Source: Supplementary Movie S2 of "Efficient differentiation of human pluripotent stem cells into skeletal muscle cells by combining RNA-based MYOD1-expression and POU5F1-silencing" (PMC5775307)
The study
The authors try to turn human pluripotent stem cells (embryonic and induced lines) directly into skeletal muscle cells without altering the genome. They transfect synthetic mRNA encoding the muscle transcription factor MYOD1 over the first days, together with one dose of an siRNA against the pluripotency factor POU5F1 (OCT4).

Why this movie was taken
It is part of testing the properties of the cells obtained. Cells given both the siRNA and the MYOD1 mRNA were cultured further in medium with 2% horse serum and then filmed. No stain or fluorescent reporter is mentioned for this film; the picture looks like transmitted light, probably phase contrast, so the brown tint and bright edges are not markers. Single panel with black side bars. The first usable frame is nearly uniform grey, for a reason not stated. The cell line, day of filming, frame interval, playback speed and scale are not given, and no clock or scale bar is visible in the two frames checked. About half of the frames are repeats.

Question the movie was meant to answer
How do these cells look and behave over the time filmed, and if anything changes, where and with what timing?

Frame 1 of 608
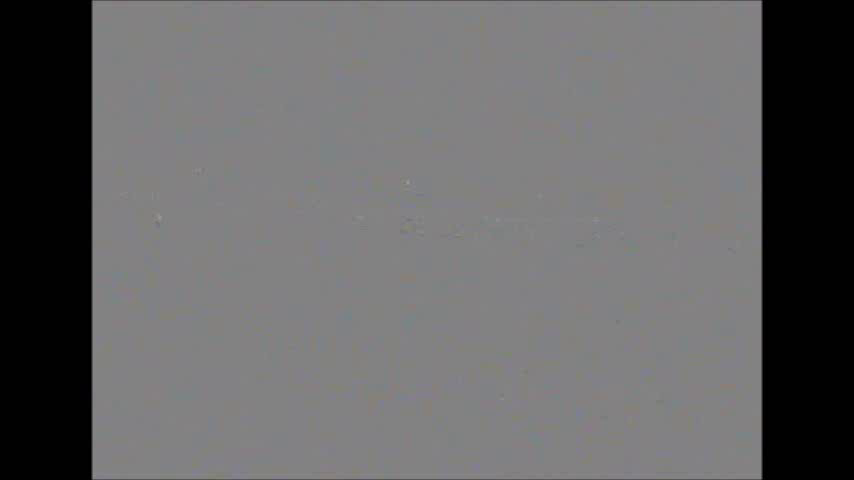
The system is a culture of human pluripotent stem cells being pushed into skeletal muscle without any change to the genome. POU5F1 normally sits at the centre of the network that keeps these cells pluripotent; the siRNA destroys its mRNA and so should weaken that hold. The synthetic mRNA is translated in the cytoplasm into MYOD1, which enters the nucleus, binds E-box sites with E-protein partners and, in other cells, switches on myogenin, contractile genes and exit from the cell cycle. Both treatments are transient, so lasting muscle identity would require the cells' own myogenic genes to take over. Low-serum medium, here 2% horse serum, typically favours that step: myoblasts elongate, align, fuse into multinucleated myotubes and assemble sarcomeres. If excitation, calcium release and the sarcomeres become coupled, myotubes may twitch. The film can therefore test shape, fusion, migration and perhaps contraction, though without a reporter it cannot show MYOD1 or POU5F1 levels.

The cells' present state cannot be read. The field is almost featureless grey, with only scattered specks and no resolvable cell outline, probably because the video has not yet decoded a full picture. This blankness is not evidence that cells are absent or inactive.

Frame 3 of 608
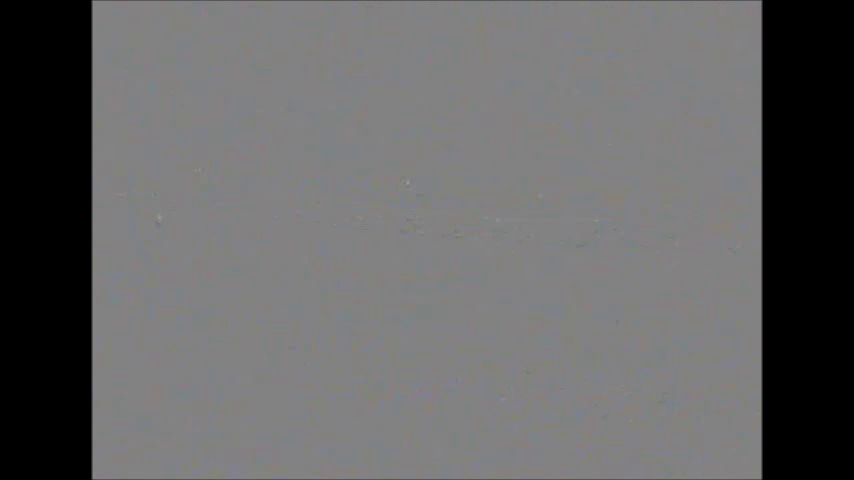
The cells still cannot be read, so this interval says nothing yet about elongation, fusion or twitching. No cell outline or nucleus has emerged from the flat grey. The few specks stay where they were, and a short, faint straight line has appeared among those near the middle, too slight to call a fibre edge. That fits the earlier guess that the video has not yet received a full picture, in which case only places that differ from one frame to the next would leave a trace.

The stillness of the specks should not be taken as quiescent muscle. A myotube twitch shortens and relaxes the cell within about a second or less, whereas fusion and migration take many minutes to hours; with the frame interval unknown and no cell edges to follow, neither can be tested here. The first frame that resolves cell borders will have to serve as the baseline.

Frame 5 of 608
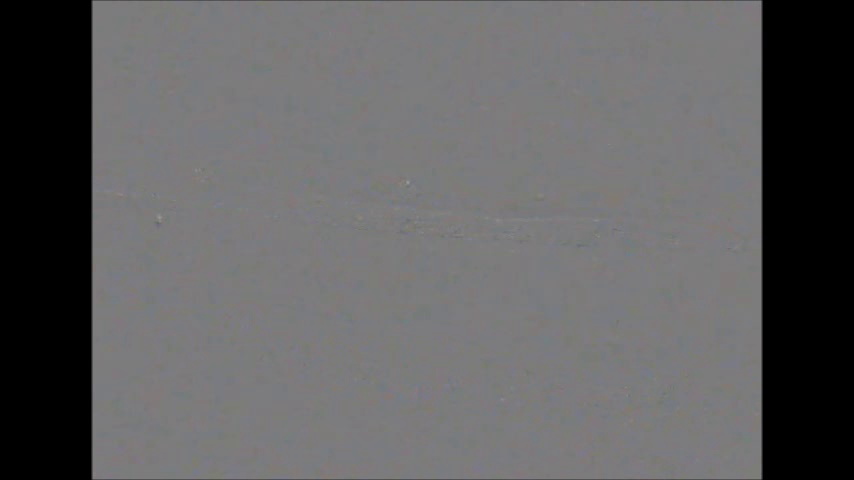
An elongated, fibre-like cell or a bundle of aligned cells is probably starting to show. The specks across the middle of the field now join into a long, narrow, gently sloping band with fine edges running along it.

This shape would fit myogenic cells, which lengthen and align as MYOD1 targets build the contractile cytoskeleton, but neither nuclei nor striations can be seen, so a fused myotube cannot be told from lined-up single cells. The band did not grow here: elongation takes hours.

If the video is adding only frame-to-frame differences to a blank field, the band marks where something is moving, and a twitching or relaxing fibre would be one candidate. No shortening and relaxation can be followed yet, so contraction remains untested.

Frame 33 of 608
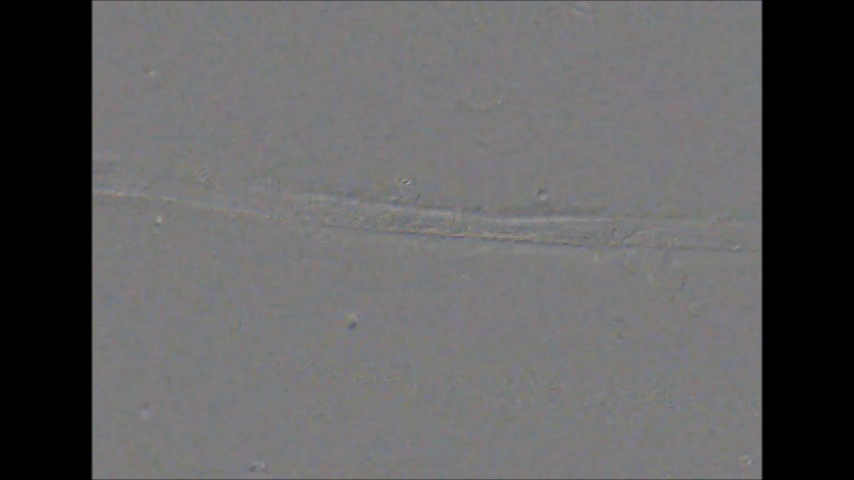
A long myotube-like cell, or a tight bundle of elongated cells, crosses the field as two near-parallel edges with fine streaks running lengthwise, and it is probably moving. Its trace strengthens steadily over about the first two-thirds of the interval and then stops changing. A picture that was simply filling in should reveal all cells alike, yet almost everything else stays blank apart from a few isolated small bodies, which could themselves be jiggling in the medium.

A slow, fading, one-way slide of a single fibre is what the tail of a relaxation would leave: calcium is pumped back into the sarcoplasmic reticulum, the crossbridges let go, and the cell creeps back to its resting length. That is a guess, because the start of the movement was not seen and its direction cannot be read from differences alone. The length and alignment fit myogenic differentiation, but no nuclei or striations are resolved, so fusion is undecided.

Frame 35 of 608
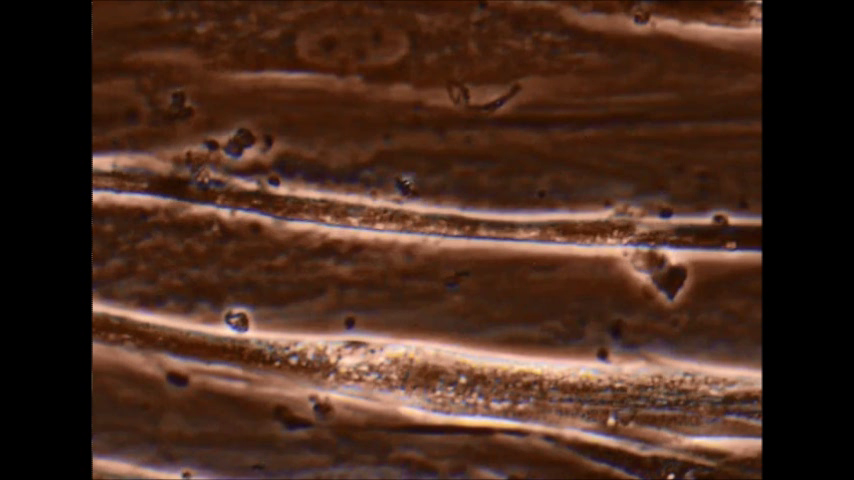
The culture now reads as a sheet of long cells sharing one axis, the form expected when MYOD1-driven cells become spindle-shaped or tubular. Two thick fibres with strong bright edges span the field, so they stand taller or rounder than the flat cells around them, as maturing myotubes often do. The lower fibre is packed with refractile granules, perhaps vesicles or lipid droplets, which could mark metabolic activity or stress. Above them, a flat, spread cell shows a large oval nucleus with dark nucleoli, so differentiation is probably uneven. Neither fibre shows countable nuclei or clear striations, leaving fusion and sarcomeres unproven.

The fibres did not form in this interval; the full picture simply arrived. It supports the idea that the earlier band marked movement of the upper fibre: the lower fibre has at least as much contrast, yet left only a faint trace before, and the flat cell's nucleus left none. Whatever was moving, it was one fibre and not the whole sheet.

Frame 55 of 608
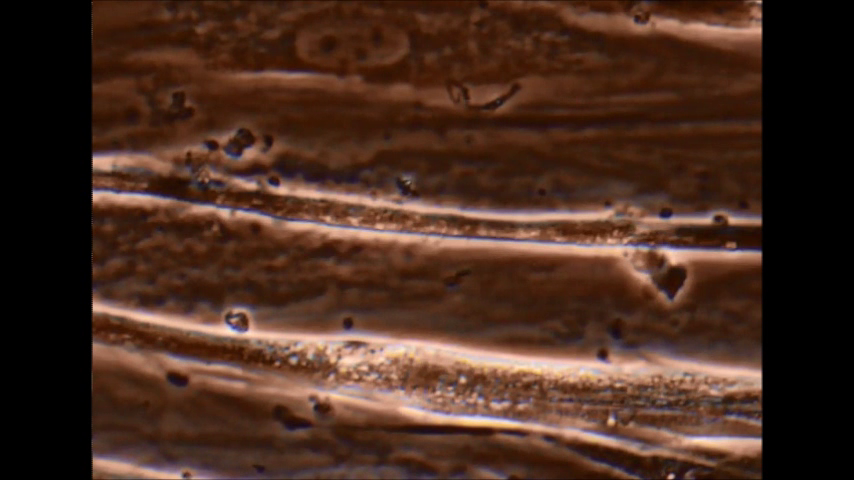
The fibres are at rest over this interval. Both thick fibres keep their course and width, and the granules in the lower one and the bodies lying against the upper one hold their places, so no cell visibly shortens, pulls on its neighbours or migrates. This is the first stretch with resolved cells throughout, so it is a firmer resting baseline than the earlier outline.

Rest does not argue against muscle identity: a myotube stays relaxed while its cytosolic calcium is low, and these fibres may simply be between twitches, or may lack working excitation–contraction coupling or sarcomeres. With the frame interval unknown, the quiet period cannot be timed.

The flat cell's nucleus is now clearer, pale with several dark nucleoli, which fits open chromatin and active ribosome production, though picture sharpening explains the change. The upper fibre's stillness does not contradict the idea that its earlier band marked movement, because that trace had already stopped growing before the full picture arrived.

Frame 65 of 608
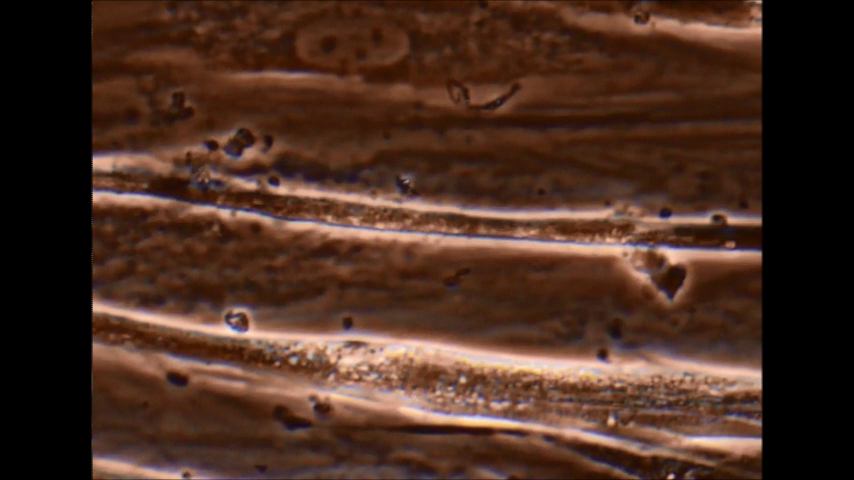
The upper fibre contracts. From about a quarter of the way through, within only a few frames, both of its edges and the granules between them swing together toward the flat cell with the nucleus, by about a sixteenth of the fibre's width along its middle stretch, so the gentle sag of the fibre straightens. The bodies attached along it beyond the large pair travel along its length toward its middle, the opposite stretch shifts slightly the other way, and the fibre thickens by about 1%. Material converging from both sides is what active shortening produces, as myosin pulls on actin in response to a rise in cytosolic calcium; a passive tug from one end would move everything one way. The visible shortening is only about half a percent, probably because the fibre is held by its attachments.

The lower fibre, the nucleus and the loose bodies do not share the movement, so it is neither a jolt of the dish nor a focus change, and the two fibres are not mechanically coupled. The upper fibre is still held shortened at the end; a return would make this a twitch.

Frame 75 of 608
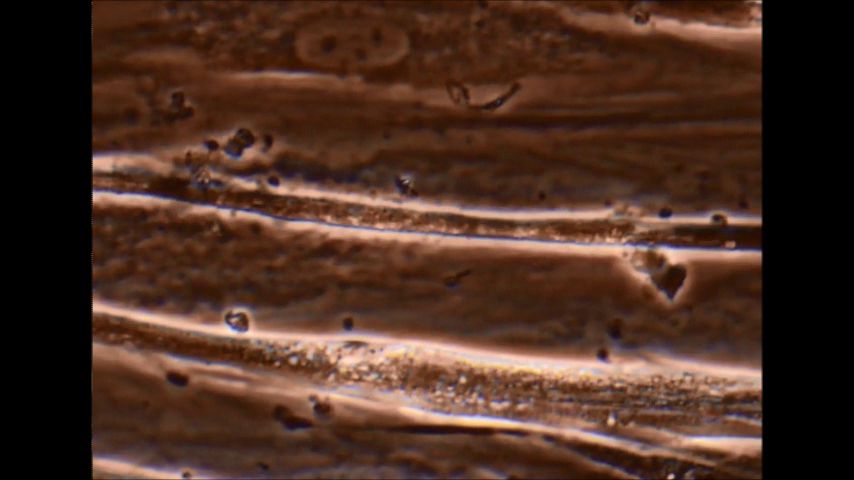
The upper fibre stays contracted for most of this interval and begins to let go only at the end. Its edges, granules and attached bodies hold the shifted position with hardly any change, then start back toward their resting places in the last few frames, slowly compared with the abrupt onset. Holding and then easing back fits calcium staying high in the cytosol for a while before pumps return it to the sarcoplasmic reticulum and crossbridges detach, though no calcium is recorded here. The lower fibre and the flat cell's nucleus remain still.

Tiny particles move independently of this. A small dark speck over the flat cell above the upper fibre creeps a short way toward that fibre, mostly in the second half, while a speck below the lower fibre may shift slightly in a different direction. They are probably loose debris jostled by the medium, or possibly vesicles carried within the flat cells.

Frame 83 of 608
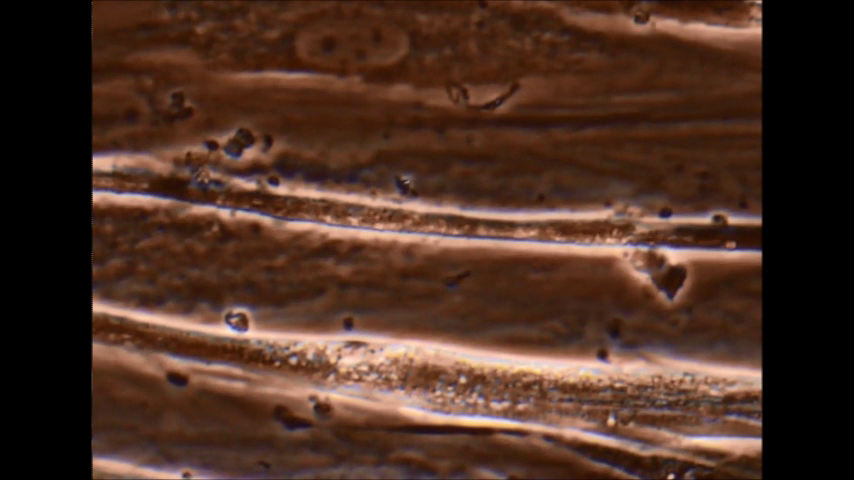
The upper fibre relaxes through this interval. Its two edges and the granules between them slide back together toward the resting course, passing the halfway point, and the attached bodies, including the large pair, move back outward along the fibre. This is the return that a twitch requires: the crossbridges release, and stretch stored in the fibre's attachments and cytoskeleton probably pulls it back to length. The return takes several times as long as the onset, as is usual in muscle, where removing calcium is slower than releasing it.

The lower fibre's packed granules hold their pattern, giving no visible shortening or streaming, and the flat cell's nucleus keeps its shape and place, so the movement belongs to one cell. A small dark speck just above the upper fibre may edge slightly closer to it, while the fibre edge itself retreats from it, so the two are not moving as one. It is probably loose debris.

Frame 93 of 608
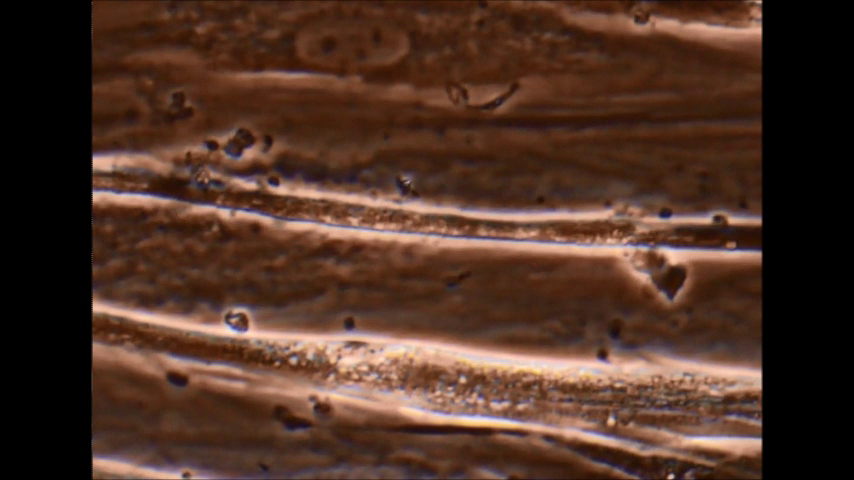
The upper fibre completes most of its relaxation. Its edges and granules drift the last part of the way back and slow as they near the resting course, so that roughly nine-tenths of the sideways shift has been undone; the attached bodies are following outward along the fibre but lag a little. A fast rise and a slowing, drawn-out return make the whole event the shape of a single twitch, so this fibre has working contractile machinery. Striations are still not resolved, so how its sarcomeres are arranged cannot be said.

The lower fibre does not take part, and the flat cell's nucleus and nucleoli are unchanged. The small dark speck just above the upper fibre may settle a fraction closer to it early on and then stay. Its movement does not follow the fibre's edge, so loose debris settling or drifting is the simplest guess; a vesicle carried inside the flat cell remains possible.

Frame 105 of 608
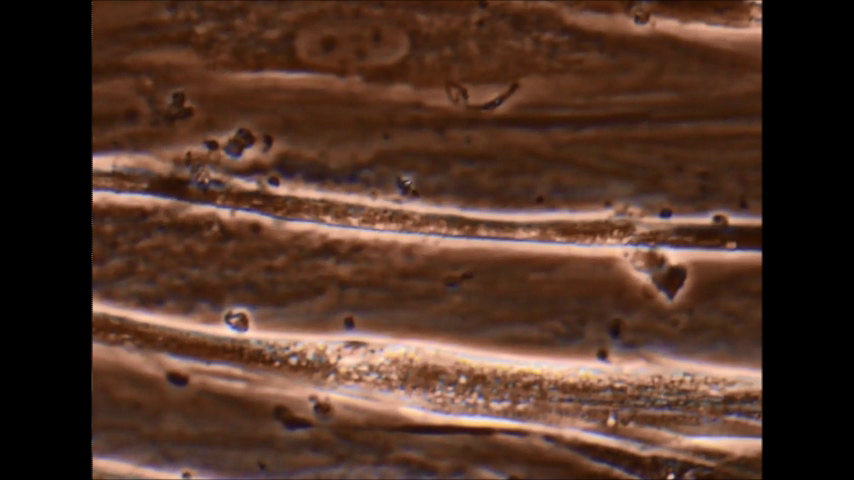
The upper fibre is back at rest after its twitch. Its edges move only the last trace toward the resting course, and its attached bodies creep slightly farther outward. The lower fibre's refractile granules keep their pattern, so there is no visible streaming along it, and the flat cell's nucleus and nucleoli are unchanged.

What else moves is small and unattached: one or two faint specks over the flat cells above the upper fibre appear to shift or come into focus, and a tiny body below the lower fibre looks rounder, as if it had turned. The cells beneath do not deform with them, so this is probably loose debris drifting or tumbling in the medium, which also remains the simplest explanation for the creeping speck noted before. Passive movement of this kind tells us nothing about muscle function. The upper fibre is probably between twitches; the lower one has not yet shown that it can contract.

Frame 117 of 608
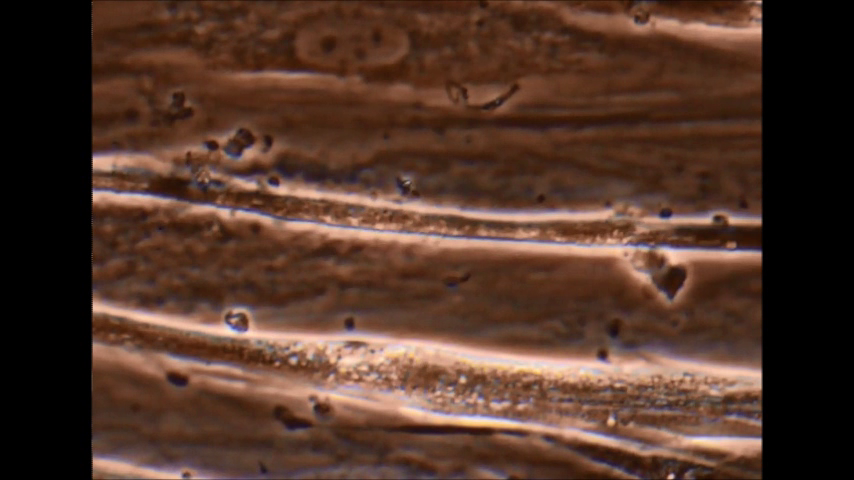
Both fibres rest. The upper one has settled on its resting course with only a residual creep of its attached bodies, so it is in the quiet phase that follows a twitch, with cytosolic calcium presumably low. The lower fibre still shows no shortening or transport along its length.

Midway through, a few small bodies change at the same moment: one lying against the upper fibre, the slender body between the two fibres and the tiny body below the lower fibre. They do not move in one direction, and the cells under them do not shift, so this is neither a contraction nor a jolt of the culture. The bodies are probably tumbling or rocking in the medium, and their timing may only look shared because the recording updates in steps.

The flat cell's nucleus keeps its outline, place and nucleoli, giving no sign of division or death in that cell. Whether the upper fibre will twitch again is the next thing to watch.

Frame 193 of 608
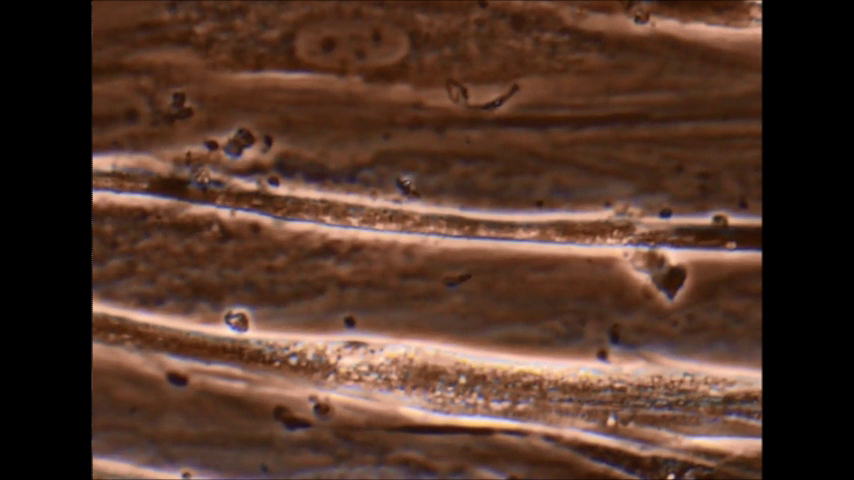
The upper fibre twitches a second time and relaxes fully within this interval. About a fifth of the way in, its edges, granules and attached bodies again jump together, the middle swinging toward the nucleated flat cell and the bodies near the large pair sliding toward mid-fibre. The shift peaks about 12 frames after onset, is half undone after about 26 and nine-tenths undone after about 44. Size and direction match the first twitch, and the onsets are 72 frames apart, so the same contractile segment is being activated again; a repeated calcium rise, spontaneous or paced, would do this. The lower fibre and the flat cell's nucleus do not take part.

The small dark speck above the upper fibre creeps closer in small steps, mostly in the first two-thirds, then stays near the fibre's edge. It does not follow the fibre's jump and return, so loose debris or slow vesicle transport in the flat cell fits better than a pull. The slender body between the fibres tilts back and forth, and the tiny body below the lower fibre goes from elongated to round, as tumbling particles would.

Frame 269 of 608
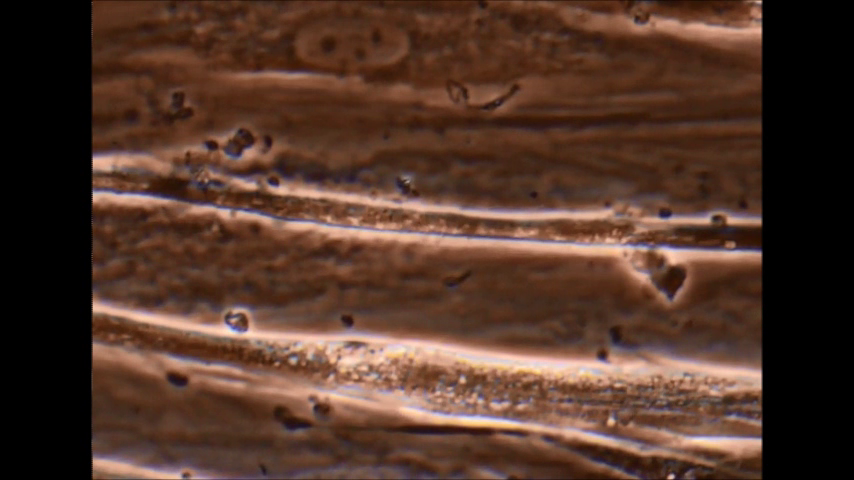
The upper fibre keeps beating. A third twitch starts almost at once, is half relaxed after about a third of the interval and over by about 60%; after a rest, a fourth begins in the last few frames, so the interval ends with the fibre contracted. Both show the same abrupt sideways swing, the same convergence of attached bodies and a slow return. The local rearrangement of bright granules inside the fibre is this movement: the granules are carried with the contracting cytoplasm. Onsets are now 66 and 68 frames apart after the first gap of 72, so the beat is rhythmic without being exact. That would suit spontaneous firing of the fibre's membrane, although outside pacing cannot be excluded. The lower fibre stays still throughout.

The small particles jiggle on their own schedule. The dark speck above the upper fibre retreats from its edge in small steps and shifts a little along it; the slender body between the fibres becomes thinner and more tilted, and the tiny body below the lower fibre becomes elongated again. Brownian motion would do this.

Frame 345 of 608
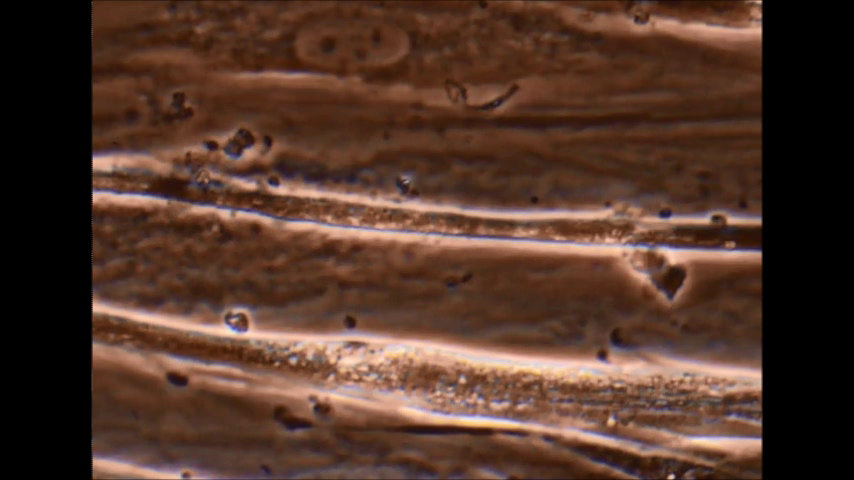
The upper fibre finishes its fourth twitch and starts a fifth. The contraction already under way peaks early, is half relaxed by about a quarter of the interval and fully relaxed by just under half; the fibre then rests until the next abrupt contraction in the last tenth, 74 frames after the fourth. The movement again carries edges, granules and attached bodies together, and its size has not fallen, so neither fatigue nor loss of attachment shows. The bodies on the fibre ride with it, which shows they adhere to it. The lower fibre and the flat cell's nucleus stay still.

Particles off the fibre keep their own motion. The dark speck above the upper fibre hovers at first, then steps back toward the fibre around mid-interval and stops short of its edge. Having approached, retreated and approached again out of step with the beats, it wanders within a small range, as a particle loosely held at the cell surface would; vesicle transport is still possible. The slender body between the fibres now looks two-lobed, and the tiny body below the lower fibre is rounder again.

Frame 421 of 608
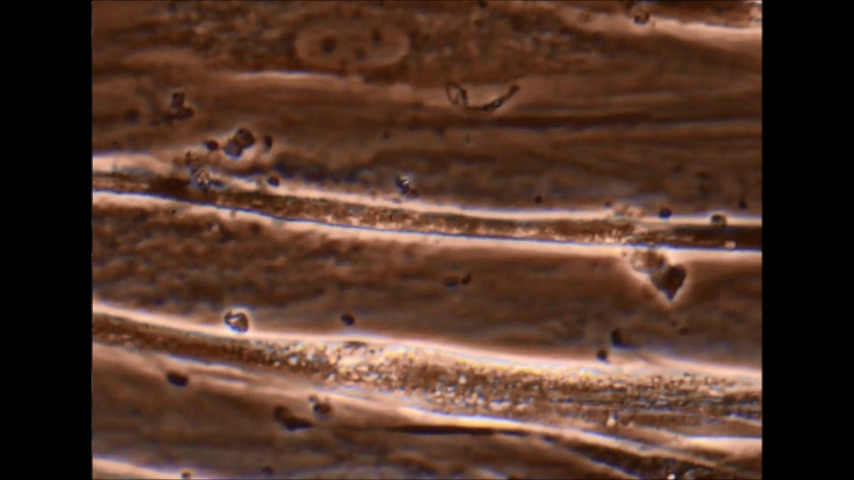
The upper fibre relaxes from its fifth twitch and begins a sixth. The fifth is half undone by about a quarter of the interval and over by about half; the fibre rests, then contracts abruptly again in the last tenth, 74 frames after the previous onset. Each cycle has the same form: a sudden onset, a short hold, a slow return and a rest. That suggests brief activation followed by slower calcium removal, with the fibre's excitability recovering before the next event. The lower fibre's granules show no shared shift at these moments.

The dark speck above the upper fibre edges slightly along it and toward it, pauses, then backs off a little late on, within its earlier range, so confined jitter still fits better than directed transport. Between the fibres, one lobe of the two-lobed body swings upright by mid-interval and then tips back while the other stays put. It is therefore probably two particles, one of them pivoting, so my earlier account of a single tumbling body was too simple.

